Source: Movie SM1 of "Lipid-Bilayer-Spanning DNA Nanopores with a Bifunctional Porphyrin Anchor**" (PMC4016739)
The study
The authors fold six DNA strands into a hollow six-duplex barrel, designed as about 14 nm by 5.5 nm, carrying two hydrophobic tetraphenylporphyrin tags at one end. They test how these barrels interact with artificial lipid bilayers. There are no living cells.

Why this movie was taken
The porphyrin tag is itself fluorescent, so bright signal reports the tagged DNA. Barrels (3 nM) were incubated for 1 h at room temperature with giant unilamellar vesicles (DPhPC lipid in the related figure), then imaged with a 532 nm laser and an EMCCD camera. Single greyscale fluorescence panel; the lipid is not described as separately labelled. Camera acquisition time 5 ms; frame interval and playback speed are not given, no clock is printed, and many of the file's frames are repeats. The white bar is a scale bar of unstated length (5 µm in the related figure, possibly the same here).

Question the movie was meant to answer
Where is the porphyrin fluorescence relative to a vesicle, and how do its position and brightness behave over time?

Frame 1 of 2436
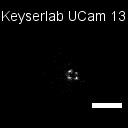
The DNA barrels appear to be held at the membrane of one vesicle: porphyrin fluorescence sits in four patches around a dark centre, with a fainter arc joining two of them on one side. The lipid is not described as labelled, so the vesicle's outline is inferred from this ring, about 2 µm across if the bar is 5 µm.

Each barrel is six DNA strands folded into six parallel duplexes around a hollow core. DNA is highly charged and normally avoids a bilayer's oily interior, so the two tetraphenylporphyrins at one end serve as hydrophobic anchors. They also fluoresce, so they report where the tagged DNA is. Barrels and vesicles have already had an hour together, so initial binding is over; the test is whether the tags stay at the membrane, move within it or lose their signal.

The dark interior and surroundings argue against a large unbound or enclosed pool, although fast-diffusing barrels or display contrast could hide a dim one. The uneven rim suggests few barrels or clusters rather than a uniform coat. Each barrel is far below optical resolution, so a patch cannot be counted as one barrel, and this frame cannot distinguish a barrel spanning the bilayer from one merely anchored to its surface.

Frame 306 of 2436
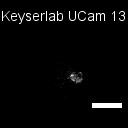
The porphyrin-tagged barrels stay with this vesicle while it wanders by roughly a third of its diameter, so tags and vesicle seem to travel together. That fits lasting attachment, although exchange with unbound barrels could look the same.

The original four patches do not persist: the signal breaks into changing specks, and now forms a bright patch on one side and a thin arc around an off-centre dark pocket on the other. Anchored barrels may be diffusing sideways in the fluid bilayer, but vesicle rotation, focus changes and the few photons caught in 5 ms could also reshuffle the pattern, so individual barrels cannot be tracked.

Brightness dips to about half near frames 81 and 236 and each time recovers, ending at about its starting level, which bleaching alone would not explain. During the second dip a thin lower arc stays sharp, so a simple loss of focus is not shown either; unsteady excitation is another possibility. Because light often fills the middle, my earlier arguments for stable clusters and against an enclosed pool weaken: it could come from membrane above or below focus, or from barrels inside.

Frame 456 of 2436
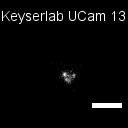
The porphyrin-tagged barrels keep company with the vesicle as it drifts farther, now by roughly half its diameter and mostly in one direction after a small initial wobble. No detectable signal is left along its path, which strengthens the case that the tags are carried by the membrane. The drift is probably Brownian motion or slow flow of the surrounding fluid; without a frame interval the two cannot be separated.

One flank stays brightest for much of the interval, while the fainter specks elsewhere keep rearranging. That patch then fades, a small spot brightens at the lower edge, and a bright patch returns on the original flank, where it now sits as one of three lobes. A loose barrel cluster passing in and out of focus could do this, so I dismissed lasting clusters too readily; chance regrouping of mobile barrels fits too.

Total brightness fluctuates without a clear net loss, so neither bleaching nor mass detachment is evident yet.

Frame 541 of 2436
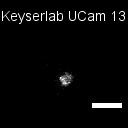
The barrels still look held by the vesicle membrane but free to redistribute within it. The strongest porphyrin signal switches from one flank to the other and back several times, then spreads along one flank and the lower rim. This weakens my idea of one loose cluster passing through focus, because no patch keeps its place or follows a continuous path. Mobile barrels that briefly coincide fit better, with sparse photon counts exaggerating the contrast. For a sphere about 2 µm wide, lateral diffusion in a fluid bilayer should usually reshuffle tags faster than Brownian rotation, but the unknown frame interval prevents a test here.

Just before the current frame, the signal opens into a broken ring with a dark centre, then fills in again. That ring argues against a large, steady enclosed pool; the filling probably comes from membrane above or below focus.

The vesicle drifts only about a quarter of its diameter and ends somewhat brighter, so there is still no sign of net tag loss.

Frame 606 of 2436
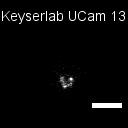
The barrels remain with the vesicle and again show most signal along its rim, which is where membrane-held tags should appear: a shell seen edge-on stacks more porphyrins along the line of sight. After an overall dimming, the signal recovers as patches on opposite flanks, briefly fills the disc, and now forms an open-topped arc around a dark centre. That recurring dark centre further disfavours a large, steady pool of barrels inside.

One flank holds the brightest patch in most views after the dip, but the brightest site still hops, and the compact spot that ends the interval sits on the opposite flank. So a place can be favoured for a while without one patch staying put. A slow-moving barrel cluster among mobile barrels could explain this, as could repeated chance gatherings. The paired flanks might also reflect membrane-aligned porphyrins being excited unevenly by a polarised laser, but the polarisation is not given.

The vesicle drifts about a quarter of its diameter. The recovery, which passes well above the level before the dip, argues against bleaching as its cause; focus or excitation changes are likelier, and net tag loss is still not evident.

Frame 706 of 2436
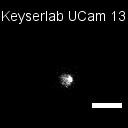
The membrane-held barrels first spread around the whole vesicle, then one flank gains a large amount of signal. Porphyrin spots change places along the rim until a nearly complete, dimmer ring appears. The site returning most often is the lower rim, where signal is brightest in about a third of views and remains as a spot when the interval is averaged. Bright points there and on other sides show that polarised excitation on one fixed axis cannot alone set the pattern, although it may add to the flanks. The disc then fills and reopens with a brighter spot on one flank.

That flank builds up over about 25 frames and now carries a broad, intense patch while the rest of the disc is brighter too. A single barrel with two porphyrins could hardly produce this, and chance photon counts are also a poor explanation. A gradual build-up fits barrels gathering in the membrane or a cluster moving into focus better than one aggregate landing from solution; a rise in illumination could add to the general brightening but not explain the one-sided patch. Whether it persists should help separate these.

The vesicle barely drifts, so the redistribution does not depend on its travel. Net tag loss is still not evident.

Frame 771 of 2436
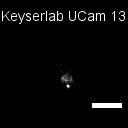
The porphyrin-tagged barrels keep redistributing around the vesicle, and the intense patch on one flank proves short-lived. It shrinks to a rim crescent and is gone as two compact spots brighten on the opposite flank. A large aggregate arriving from solution and staying put therefore becomes unlikely. A mobile cluster leaving focus or tags dispersing through the fluid bilayer both fit, but the new spots cannot be traced to the old patch.

The small lobe at the lower edge returns and recurs in nearly the same place through a dim phase, before ending as a compact spot far brighter than the disc. Chance photons alone are a poor explanation for that recurrence. It is probably a cluster of barrels, or a small labelled vesicle attached to this one. The dark gap beside it does not prove separation, since display contrast could create it.

The total signal ends at about half its level at the bright patch, but similar dips have recovered before, so bleaching or detachment is not established.

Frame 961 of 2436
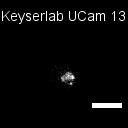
The barrels on this vesicle now seem to form two populations: a signal that lingers near the lower edge and a more mobile one elsewhere. The compact lower spot dims, merges with the rim as the disc fills and brightens, then recurs toward the lower flank, ending as a weaker point outside the main signal. That recurrence supports a slow-moving barrel cluster. Its merging with the rim weakens, but does not exclude, my alternative of a small attached vesicle, which could tumble in front of or behind the main one.

Elsewhere, porphyrin signal brightens on one flank, then on the opposite flank as a crescent and later a compact spot higher up, and finally on the first flank again. A cluster could have slid along the bilayer from crescent to spot, but new barrels meeting there would look the same.

The vesicle barely drifts, and its disc recovers from the earlier dimming, so that dip was not permanent bleaching or tag loss. Focus changes remain the likelier cause.

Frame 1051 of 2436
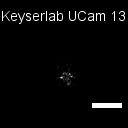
The barrels stay with the vesicle, and its porphyrin signal first climbs to the highest level so far, then collapses. Within two views the disc fills and brightens to about one and a half times the starting level (frame 971), too fast and too even to be one passing cluster. A change in focus or excitation fits; new barrels binding in that time seem less likely.

As the disc fades, three rim sites stand out: one flank, the lower edge and the opposite upper flank. Each waxes and wanes but returns close to its old place, so this is the steadiest arrangement yet, and my split between one lingering lower cluster and a mobile remainder was too simple. Slow-moving clusters fit better than chance regrouping. The lower spot helps close a broken ring, yet on average it bulges slightly beyond the round outline, so a small attached vesicle remains possible there.

By the end the signal has dropped to about a third of its starting level while keeping the three-site layout. That argues against barrels simply moving elsewhere on the membrane. The spots stay compact and the outline does not widen, so fading excitation fits at least as well as lost focus; display clipping may exaggerate the dark centre. Bleaching or tag loss cannot be excluded until we see whether the signal recovers.

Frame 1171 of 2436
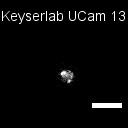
The vesicle still holds its porphyrin-tagged barrels: after dimming a little further, to its lowest near frame 1071, their signal returns in steps to almost four times that level. This answers the question left open last time, because permanent bleaching or tag loss cannot explain the dip unless fresh barrels replaced the lost ones. Through the dip the rim keeps its width and many spots stay compact, so slowly changing excitation is at least as likely as a shift through focus.

The barrels also keep rearranging. Opposed spots on one upper flank and the lower rim give way to a speckled ring, then an arc with one side dark, then three rim spots including one at the top. Averaged over the interval, however, three rim concentrations remain, and the lower one has crept partway up the neighbouring flank while the others held their places. Rigid rotation of the vesicle would move all three together, so a slow cluster or small attached body sliding along the rim fits better, with mobile barrels around it.

Now a broad, intense patch covers the upper flank, with a compact lower spot and a partly filled disc. It resembles the earlier short-lived patch, so a passing cluster is likely, but a single view cannot show whether it will persist.

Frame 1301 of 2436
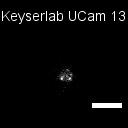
The barrels disperse from the intense upper-flank patch, while one concentration near the lower rim persists. The patch weakens at once but lingers as a smaller bright area for about 35 frames, longer than the earlier intense patch, before only faint, changing signal is left on that flank. Spreading through the fluid bilayer or a cluster leaving focus would explain this; bleaching alone would not, because the lower spot brightens as the patch fades.

That lower signal is the brightest part of the rim in about two thirds of views, changing from a compact spot to a rim crescent and back while shifting slightly up the flank. Persistence of this kind is hard to get from chance regrouping. A slow cluster, or a small labelled body attached there, among more mobile barrels fits best.

A second compact spot ends on the opposite lower flank, with no continuous path linking it to the old patch. The disc is dimmer overall and the vesicle barely drifts. Earlier dips recovered, so this one does not yet show bleaching or detachment.

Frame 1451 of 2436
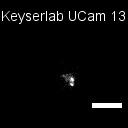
The barrels on the membrane spread out and then concentrate strongly on one side, so the distribution still does not settle. The lower-flank signal becomes a crescent facing a spot on the opposite flank. Brightness then shifts to that second flank, and the disc fills with fairly even speckle before thinning to a broken ring. Loss of the lower-flank concentration during this spread weakens my last note's case for one slow cluster, although spots later recurring higher on that flank could be the same cluster moving or fresh gatherings.

The vesicle then dims and, after a long stay in nearly one place, moves downward by nearly half its diameter within about 30 frames; both edges of its outline shift, so this is real travel and not just uneven labelling. A burst of flow or release from a weak hold on the surroundings could cause it. Such a move may also change focus or illumination, but the dimming begins before it.

Two intense adjoining patches now appear on the opposite lower flank while the rest stays faint, with no path linking them to the earlier spot. Clusters entering focus, or tagged material arriving from solution, are likelier than chance photons. A general illumination rise would not be so one-sided. Lasting bleaching or tag loss is still not shown.

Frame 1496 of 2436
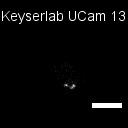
The barrels disperse from the intense double patch within the membrane, and the vesicle then dims as its downward move ends. The two patches quickly give way to one bright flank with a weaker opposite spot, then to a more central pair. Next, a speckled, nearly complete rim appears with bright spots on opposite flanks. Tagged material arriving from solution and staying as one large deposit is therefore unlikely. Mobile barrels or clusters moving through focus both still fit, and successive views share almost no pattern, so here the reshuffling is nearly complete from one to the next.

The signal then falls to one compact spot and diffuse speckle, then to a faint lower arc, and ends as an upward-facing arc with a bright spot toward each side. That arc is more concentrated but not a recovery: the total is now the lowest of the interval, less than half its start. Earlier falls this deep recovered, so bleaching or loss cannot be told from lost excitation or focus yet.

If the arc is the lower rim, the vesicle has moved down by only about another eighth of its diameter. Faint flecks above it may be compression residue, so I would not read them as detached barrels.

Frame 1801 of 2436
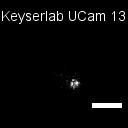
The vesicle retains its porphyrin-tagged barrels, but their signal recovers only in part. It rebounds briefly just after the last low, then spends most of this long interval at about half the level seen before the vesicle moved down. The final disc is bright because its signal is packed into a small area; its total is about three quarters of that earlier level. Some bleaching or tag loss, or a less favourable focus or excitation at the new position, all remain possible.

The barrels keep redistributing. One elongated patch on a flank gives way to separate spots around a dark centre, placed so that the earlier arc does fit the lower rim. The signal later collapses to a tight group of spots at the lower edge near frame 1601, refills as dim speckle and finally brightens into several lobes. The tight group disperses quickly, so it was not a lasting deposit; a mobile cluster or chance gathering both fit.

From about that collapse the visible outline is wider than tall: its upper part stays faint while the lower edge holds its place, leaving a height nearer 1.5 than 2 µm if the bar is 5 µm. The upper membrane may carry fewer barrels or lie out of focus, or the vesicle may be deformed or tilted. The signal has also moved sideways by roughly a quarter of a diameter, probably by vesicle drift, though uneven labelling could exaggerate it.

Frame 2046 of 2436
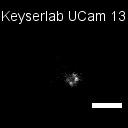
The porphyrin-tagged barrels return to the vesicle's rim, as expected for tags held by its membrane. The filled disc soon opens around dark pockets, and after several rearrangements ends as an uneven ring with bright spots on one flank and the lower edge. This supports my reading of the disc as a membrane cap near focus and counts against a large, steady pool of barrels inside.

Signal on that flank slides from its upper to its lower part, survives a general dimming and then returns higher up, while the opposite flank flares and fades. A slow barrel cluster wandering along the bilayer fits, but mobile barrels regrouping there could look the same.

For most of the interval the outline stays wider than tall, then regains its height as signal returns to the upper part. That reversal favours a temporarily faint or out-of-focus upper membrane over a permanent change in the vesicle's shape. The vesicle ends about a third of a diameter higher. Signal dips by more than half near frame 1951, then recovers to the highest level of the interval, so the dip was not permanent bleaching or tag loss.

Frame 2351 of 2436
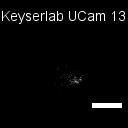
The vesicle still carries its porphyrin-tagged barrels, but their detectable signal drops sharply partway through and stays low afterwards. For about 90 frames it remains bright: the ring gives way to an intense patch on the upper flank and another on the opposite lower flank, so the barrels or clusters are still redistributing. Then, near frame 2145, the signal halves within about two views. Partial rebounds follow, but none regains the earlier level, and the interval ends as a short streak and scattered specks.

Gradual bleaching would not give such a step. A sudden change in focus or excitation, or loss of a heavily tagged part of the membrane, fits better, with bleaching perhaps adding to the low level that follows. Compact spots still appear after the step, so focus is not simply lost.

Much of the remaining signal comes from one compact area that stays near the same place for about 100 frames, while the rest of the outline nearly vanishes. A slow barrel cluster, or a small attached labelled body, would do this. The signal shifts sideways by about a third of a diameter, but with the rim missing, vesicle drift and uneven labelling cannot be separated. No distinct bright spot is seen leaving the vesicle, but single detached barrels would probably go unseen.

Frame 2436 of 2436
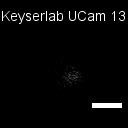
The vesicle keeps its porphyrin-tagged barrels to the end, but their signal stays low and loses its compact spots. The lower-flank concentration tightens, fades and partly returns before the signal falls to its lowest of the whole movie near frame 2376. It then comes back as a dim, filled disc, and ends as even speckle with no clear rim.

That return is different in kind from earlier ones. The total is again about what it was when the interval began, but it is spread over a wider area with softer peaks. A vesicle drifting out of focus explains this best; a cluster dispersing through the bilayer would widen the signal too, but should leave a rim or sharp specks if still in focus. Because the total does not keep falling, bleaching or tag loss gains little support from these last views.

Fine speckles this dim are partly compression texture and cannot be read as barrels. The small shift away from that flank mostly reflects its fading.

Across the movie, the tags stay with one wandering vesicle, often at its rim, and rearrange constantly. That supports membrane attachment with probable lateral mobility, but cannot show whether the barrels span the bilayer.

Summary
Each barrel is a charged DNA bundle that would normally avoid a bilayer's oily interior; two hydrophobic porphyrins at one end probably anchor it in the membrane and also report its position. No clock is given, so times are frame numbers. From the start, the tags surround a dark centre on one vesicle, about 2 µm wide if the bar is 5 µm. They stay with it as it wanders, probably by Brownian motion or slow flow, including about half its diameter by frame 456 and another fast move of over half its diameter between about 1420 and 1475.

Most of the pattern changes between views five frames apart: open arcs (606), one-sided patches (706, 1171, 1451) and separate rim spots (1051). Lateral diffusion in the fluid bilayer probably contributes, along with vesicle rotation, focus shifts and sparse photons in 5 ms. Some sites persist, however. A lower-rim concentration recurs from about 600 to 1340 and creeps up one flank while other rim sites hold their places.

Brightness rises to about three times its starting level at 971, falls to a fifth of that peak by 1071 and climbs back by 1171. After about 1400 it is mostly lower, halves again near 2145 and stays low, ending as a dim, widened disc (2436).

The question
The movie answers this partly. The porphyrin signal stays with the vesicle and often lies along its rim around a dark centre (frames 1, 606, 1051, 1671), as membrane-held barrels should. Filled discs (971, 1801) could be membrane near focus, although some enclosed barrels cannot be excluded. Position is clearly dynamic, which fits mobile barrels or clusters but does not isolate diffusion from rotation or focus. Brightness is not a simple decay: the early rise and the recovery by 1171 rule out permanent bleaching as the only cause, and the fall near 2145 is a step. The rim does not blur in the 1071 dip, so changing excitation is as likely as focus there, whereas the last 40 frames do look out of focus. Recovery after 1496 is only partial, so some bleaching or tag loss may underlie the late decline. With no separate lipid label, untagged control or height information, the movie cannot show that barrels span the bilayer.

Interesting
Intense patches appear on one side and disperse within one to about ten views (706, 1171, 1451). Barrels may gather briefly, or preformed aggregates may pass through focus. Direct porphyrin stacking is a less likely reason for extra brightness, because close stacking usually quenches porphyrin fluorescence (PMC4985641). I am moderately sure the patches exceed photon noise, but unsure of their cause. Two-colour barrels with FRET, imaged in fast z-stacks, would test this.

The lower-rim site (about 600–1340) outlasts the surrounding reshuffling and at times bulges just beyond the round outline. It could be a slow barrel cluster or a small labelled vesicle attached to this one; I am fairly confident that it persists, but not of what it is. A lipid tracer beside the porphyrin signal would show whether membrane bulges there and would report vesicle rotation.

The late low level follows steps and movements more than a smooth decay. Porphyrins can generate singlet oxygen when illuminated, so light might still bleach tags or damage DNA; DPhPC's saturated chains should resist oxidation. Confidence is low because excitation and defocus fit too. Varying laser dose, removing oxygen and adding an independent DNA dye, with refocusing, would distinguish bleaching from detachment.

